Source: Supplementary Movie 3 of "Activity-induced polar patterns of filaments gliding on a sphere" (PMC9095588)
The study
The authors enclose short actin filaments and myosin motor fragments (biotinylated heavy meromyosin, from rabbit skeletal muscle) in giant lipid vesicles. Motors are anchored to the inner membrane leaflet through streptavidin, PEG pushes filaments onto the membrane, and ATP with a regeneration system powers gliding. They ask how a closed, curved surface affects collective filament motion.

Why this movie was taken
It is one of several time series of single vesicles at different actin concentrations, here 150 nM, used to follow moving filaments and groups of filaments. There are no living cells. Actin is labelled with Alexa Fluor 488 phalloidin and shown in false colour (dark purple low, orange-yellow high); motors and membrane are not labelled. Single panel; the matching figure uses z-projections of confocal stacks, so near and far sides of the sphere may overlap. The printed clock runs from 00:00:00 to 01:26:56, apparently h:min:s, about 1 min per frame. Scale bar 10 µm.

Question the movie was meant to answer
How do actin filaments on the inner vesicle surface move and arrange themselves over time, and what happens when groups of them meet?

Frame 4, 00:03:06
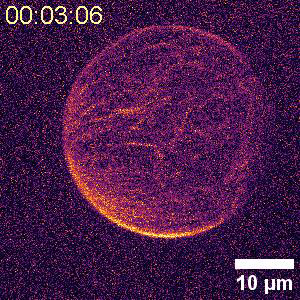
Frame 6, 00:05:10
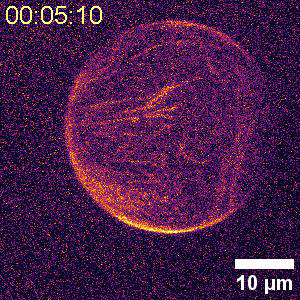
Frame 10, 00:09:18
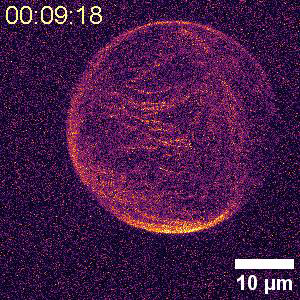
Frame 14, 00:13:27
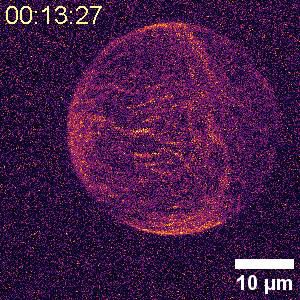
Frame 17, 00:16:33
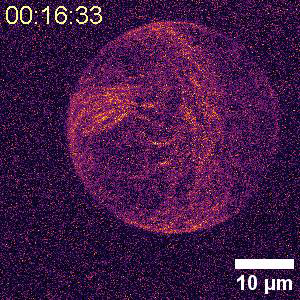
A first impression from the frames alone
The belt drifts sideways from near a pole toward the vesicle's equator, then slows before it meets the fan. Seen: the belt spans the vesicle from top to bottom, moves inward across its own length and leaves a dim cap with a smooth edge. Using the distances in the notes (about 13–14, 12, 10 and 6 µm from the centre at 00:03:06, 00:05:10, 00:09:18 and 00:13:27) and a radius near 17.5 µm, the drift along the membrane averages about 0.9 µm/min, above the 0.6 given in Note 4. It then barely moves by 00:16:33, before any contact. Established: on a sphere a filament that glides without turning follows a great circle, and bending energy penalises small circles. Inference: if the belt is an arc or ring of filaments running along a small circle, filaments would keep leaving on the equator side, so the belt would migrate toward the equator and slow there as the geodesic curvature falls. Curvature alone would then give a sideways drift, a depleted cap and a slowdown, none of which plain gliding explains. A slow turn of the actin shell, or the growing pressure of sparse filaments ahead, could also contribute.

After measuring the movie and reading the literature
Actin belt slides sideways across a vesicle
In one vesicle, a belt of motor-driven actin filaments creeps sideways from the edge toward the middle and leaves a dimmer cap, but the claimed slowing before contact is not shown, and the cause (sphere curvature, ordinary steering, or slow turning of the vesicle) is untested.

The decisive tests of the proposed cause could not be made: there are no z-stacks to give latitude or closure and no membrane marks to rule out turning. The testable part, slowing before contact, was not shown. What follows concerns one vesicle.

Short actin filaments glide on the inner membrane. During the first 20 minutes a faint belt on the right leaves the margin and moves sideways, leaving a dimmer cap. After correcting for vesicle drift this is clear at several heights. The outer edge goes from about 14.5 µm from the centre at frame 4 to about 8-10 µm at frame 14 and 4-6 µm at frames 20-22. If the belt is edge-on, this is about 0.75-0.85 µm/min; a second tracker, reliable from about frame 7, gives 0.60±0.11. The paper's gliding speed is 2.7 µm/min.

Speeds before and after frame 14 agree within error (0.87±0.07, 0.53±0.31). The second tracker shows a pause at frames 12-16, then renewed advance. Sparse filaments appear to touch the belt at about frames 9-14, before the dense fan arrives, though projection hides depth. The cap dims, but a thin right rim reappears and frame 1 does not fit the trend.

The idea is that filaments on a small circle leave it toward the equator. Straight gliding would make the belt accelerate and cross the equator in about 10 minutes (inference); that law fits worst. A slowing law fits slightly better than constant speed, but leans on near-rim frames.

Two ordinary accounts remain, neither proved. A stream heading about 13-17° off its length would drift this fast, and a dense patch on the lower rim reaches the belt's end at frames 12-14; my test of motion along the belt failed its positive control. A vesicle turn of about 2.5° per minute would also do; the authors mention GUV rotation. One rigid turn cannot explain the fan's burst at frames 15-18 or the rim patch, although the fan later moves at the belt's rate.

Slow sideways band movement appears in 3 of 5 other movies, but of 5 episodes 2 go toward the projected middle, 1 crosses it and 2 go away. Tilt is unknown.

Fig. 3b shows this vesicle only from about frame 18-19. The paper does not plot the approach, but discusses geodesic preference and stable off-equator vortices. The drift is real in this vesicle and unreported; its cause is untested and its interest modest.

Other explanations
1. Curvature-driven drift toward the equator (about 10%). Tests it needs: latitude and closure from z-stacks, and many radii (cannot be run); slowing with latitude (run, not shown); common direction in other movies (2 of 5 episodes toward the projected middle, 2 of 5 away, 1 across). For: direction fits here; over frames 1-24 a law with speed proportional to tan(latitude) fits slightly better than constant speed (AIC 23.0 vs 26.1 edge; 27.9 vs 34.6 ridge). Against: that preference rests on near-rim frames where the second finder fails. Free great-circle gliding, x = x0 cos(vt/R), ACCELERATES toward the equator and would arrive in about 10.5 min at 45 nm/s (inference); it fits worst (AIC 39.0, 47.1), with fitted rates 0.060-0.068/min against 0.15/min expected. So straight gliding does not predict a slowdown; overdamped realignment is needed. The paper's vortices persist off the equator (Fig. 4a).
2. Slow rotation of vesicle or actin shell (about 25%). Needs membrane-fixed marks, absent here. For: 0.75-0.85 µm/min is only about 2.5°/min; the fan edge moves at about that same rate over frames 18-22 (calculated); the authors name 'rotations of the GUV' as a confound; the right rim refills. Against: one rigid turn does not explain all features; the fan edge moves at about 8°/min over frames 15-18 and under 1°/min over 11-15, and the rim patch about 6°/min in-plane.
3. Pushing by sparse filaments from the left (about 5%): they would oppose the inward drift; they may hold it later.
4. Focus, display or stage artefact (about 5%): drift was corrected; the display step at frame 20 comes after most of the movement.
Remaining 10%: none of these, or a mixture.

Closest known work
Nearest opened: PMC9095588 (source): same vesicle and the geodesic-versus-small-circle argument, with stable off-equator vortices. Left as new: only the description of one belt's sideways approach at about 0.6-0.9 µm/min in one vesicle. PMC10039078 (opened by keyword): rotating spherical tissues; states that non-interacting self-propelled particles follow geodesics; concerns velocity waves along the equator, not latitude drift of a filament belt. PMC5507919 (listing only): curvature controls defects in active nematics. PMC11129142 (listing only): topography orients gliding filament swarms; not a closed sphere. Sknepnek and Henkes 2015 and Shankar et al. 2017 are cited in the source and not read.

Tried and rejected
Independent step-edge tracker: failed on frames 1-6; fits including them gave no drift; used from about frame 7. Belt-motion correlation: not significant, positive control failed. Structure-tensor orientation: coherence too low. Frame 15 circle fit failed (radius 93.8) and was replaced by a neighbour-based value. Comparison of drift laws: depends on early near-rim points. Edge speeds in other movies, along hand-chosen axes with rough circle fits, so indicative only: Movie 6 -0.24 to 0.32 R at 1.17°/min and 0.10 to 0.62 R at 1.53°/min; Movie 4 0.28 to 0.44 R at 0.27°/min; Movie 5 -0.24 to -0.14 R at 0.71°/min and -0.46 to -0.22 R at 1.91°/min. Whether far-side actin shares the belt cannot be separated in a projection.

